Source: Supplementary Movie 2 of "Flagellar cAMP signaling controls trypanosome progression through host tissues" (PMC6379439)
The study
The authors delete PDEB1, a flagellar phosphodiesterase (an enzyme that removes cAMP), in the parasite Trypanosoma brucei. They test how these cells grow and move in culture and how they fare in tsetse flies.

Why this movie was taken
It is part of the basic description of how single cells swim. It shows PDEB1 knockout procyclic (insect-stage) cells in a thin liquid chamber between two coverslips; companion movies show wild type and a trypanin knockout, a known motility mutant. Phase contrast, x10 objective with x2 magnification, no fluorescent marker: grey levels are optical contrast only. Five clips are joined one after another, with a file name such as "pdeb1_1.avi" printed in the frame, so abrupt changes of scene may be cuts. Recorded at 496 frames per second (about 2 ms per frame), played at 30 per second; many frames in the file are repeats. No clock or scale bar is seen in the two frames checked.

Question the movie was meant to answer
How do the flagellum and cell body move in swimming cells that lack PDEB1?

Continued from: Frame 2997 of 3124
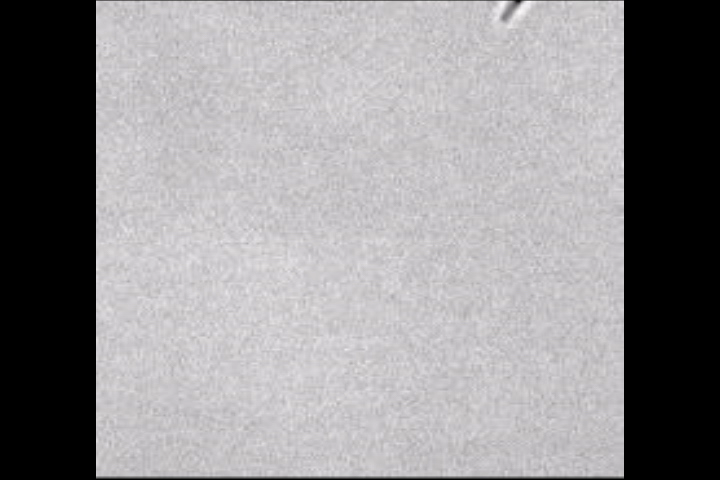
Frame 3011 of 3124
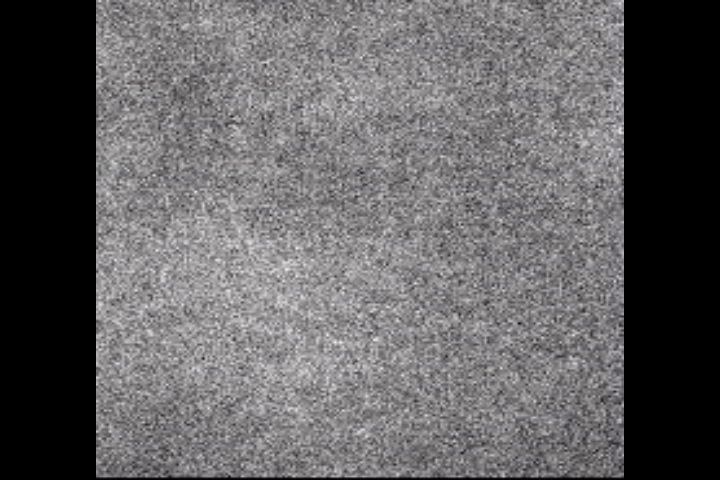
The last knockout cell rocks once more and then leaves the field, posterior last, so it keeps moving for as long as any of it can be seen. Within at most about 0.03 s, the posterior draws in until only its tip shows. It then comes back out slanting the opposite way, its tip about two body widths to the side, and finally disappears. This second in-and-out movement fits a jerk and recoil within a flagellar wave, or a posterior tilting in depth; net forward swimming probably contributes to the exit, but a brief return cannot be excluded.

This slant returns to the side it held about 0.07 s earlier, so the posterior keeps the rocking period of the rest of the run.

The background becomes grainier as the cell leaves, supporting automatic grey scaling rather than a change in the medium. The flagellum stays unseen, so wave direction remains untested here.

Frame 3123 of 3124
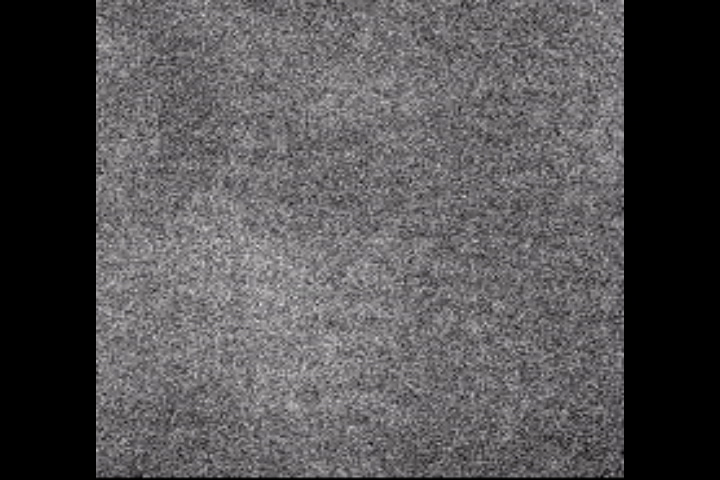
The last PDEB1 knockout cell does not come back into view, so its net forward swimming has probably carried it clear of the field. The medium stays empty at every moment sampled over at most about 0.23 s, enough for roughly three swings at the period seen earlier. If the posterior were only jerking in and out with each swing, it would probably have reappeared. A move in depth remains possible. The grainy background only flickers, as expected if grey scaling amplifies noise in an empty field.

Across the clips, flagella lacking PDEB1 still beat, carry opposed bends, turn cells and drive tip-led runs. Lost cAMP breakdown therefore does not abolish the motor or its bend switching. Whether speed, beat frequency or turning is normal needs the wild-type movie, and cAMP itself was not measured here.

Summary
Dynein motors slide the microtubule doublets of the trypanosome's single, attached flagellum. The resulting bends deform the body, and net tip-to-base beating pulls the cell flagellum first. Real times below assume 2 ms per frame; any repeated frames make them upper limits.

In the first clip a PDEB1 knockout cell swam straight, with bends running tip to base, then turned with a held hook (frames 134 to 512) and hooked again before the cut. In the second clip (to frame 1303) cells bent, hooked and tilted in depth; one advanced about a body length in 0.6 s, while others mostly reoriented. In the third clip, a cell turned by about a right angle within 0.76 s (1387 to 1765), then ran nearly straight for two-thirds of a body length in 0.33 s (to 1926). The fourth-clip cell ran one body length in 0.76 s, slowing to a third of its speed near the end, then three-quarters more in 0.42 s (1933 to 2521). The last cell moved about 1.7 lengths in 0.76 s (2528 to 2906), its posterior rocking about every 0.07 s. It left by frame 3011 and did not reappear.

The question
The movie answers much of this. Flagella lacking PDEB1 carry opposed bends (1933 and 2528) that extend into the attached body, and cells turn (1387 to 1765) and make tip-led runs (1765 to 1926, 1933 to 2521, 2528 to 2906). Tip-to-base waves can be followed in the first clip's approach and in the fourth clip's slow phase (before 2311); elsewhere direction is inferred from forward progress. The beat is probably three-dimensional, since ends tilt through focus (1247 to 1303). The companion wild-type cells also run tip first, and one holds a hook for about 0.3 s and then turns, so these behaviours are not peculiar to the knockout. A few chosen cells cannot show whether speed, beat frequency or turning rate is normal. cAMP was not measured. In other work, PDEB1 knockouts lose their response to pH gradients (PMC8807625), so the defect may lie in sensing rather than in the motor.

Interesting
1. During the third-clip turn the outer anterior curls about every 0.05 s while the hook is held through about six beats. A steady bend may be added to an ongoing beat, or a switch to base-to-tip beating may hold the fold. The held hook and the beat beyond it are clear, the mechanism is not. Full-rate flagellar tracing in wild type and knockout would test it, as would acute PDE inhibition with a cAMP sensor.

2. The fourth-clip cell slows to a third of its speed for nearly 0.2 s while its rocking stops, then recovers. This could be a spontaneous pause of the beat, which wild-type cells also make in other work (PMC9536576), or uneven timing in the file. Confidence is moderate. Recordings with timestamps would settle it.

3. The tracked knockout runs cover about 1.0 to 2.2 lengths per second, against about 0.6 to 0.8 for four wild-type cells, and bodies rock at about 8 to 14 against mostly 4 to 6 times a second. Speed and rocking are raised together, which fits either faster knockout cells or a different frame rate in the two files. Confidence in a real difference is low. Original recordings with timestamps and many unselected cells are needed.

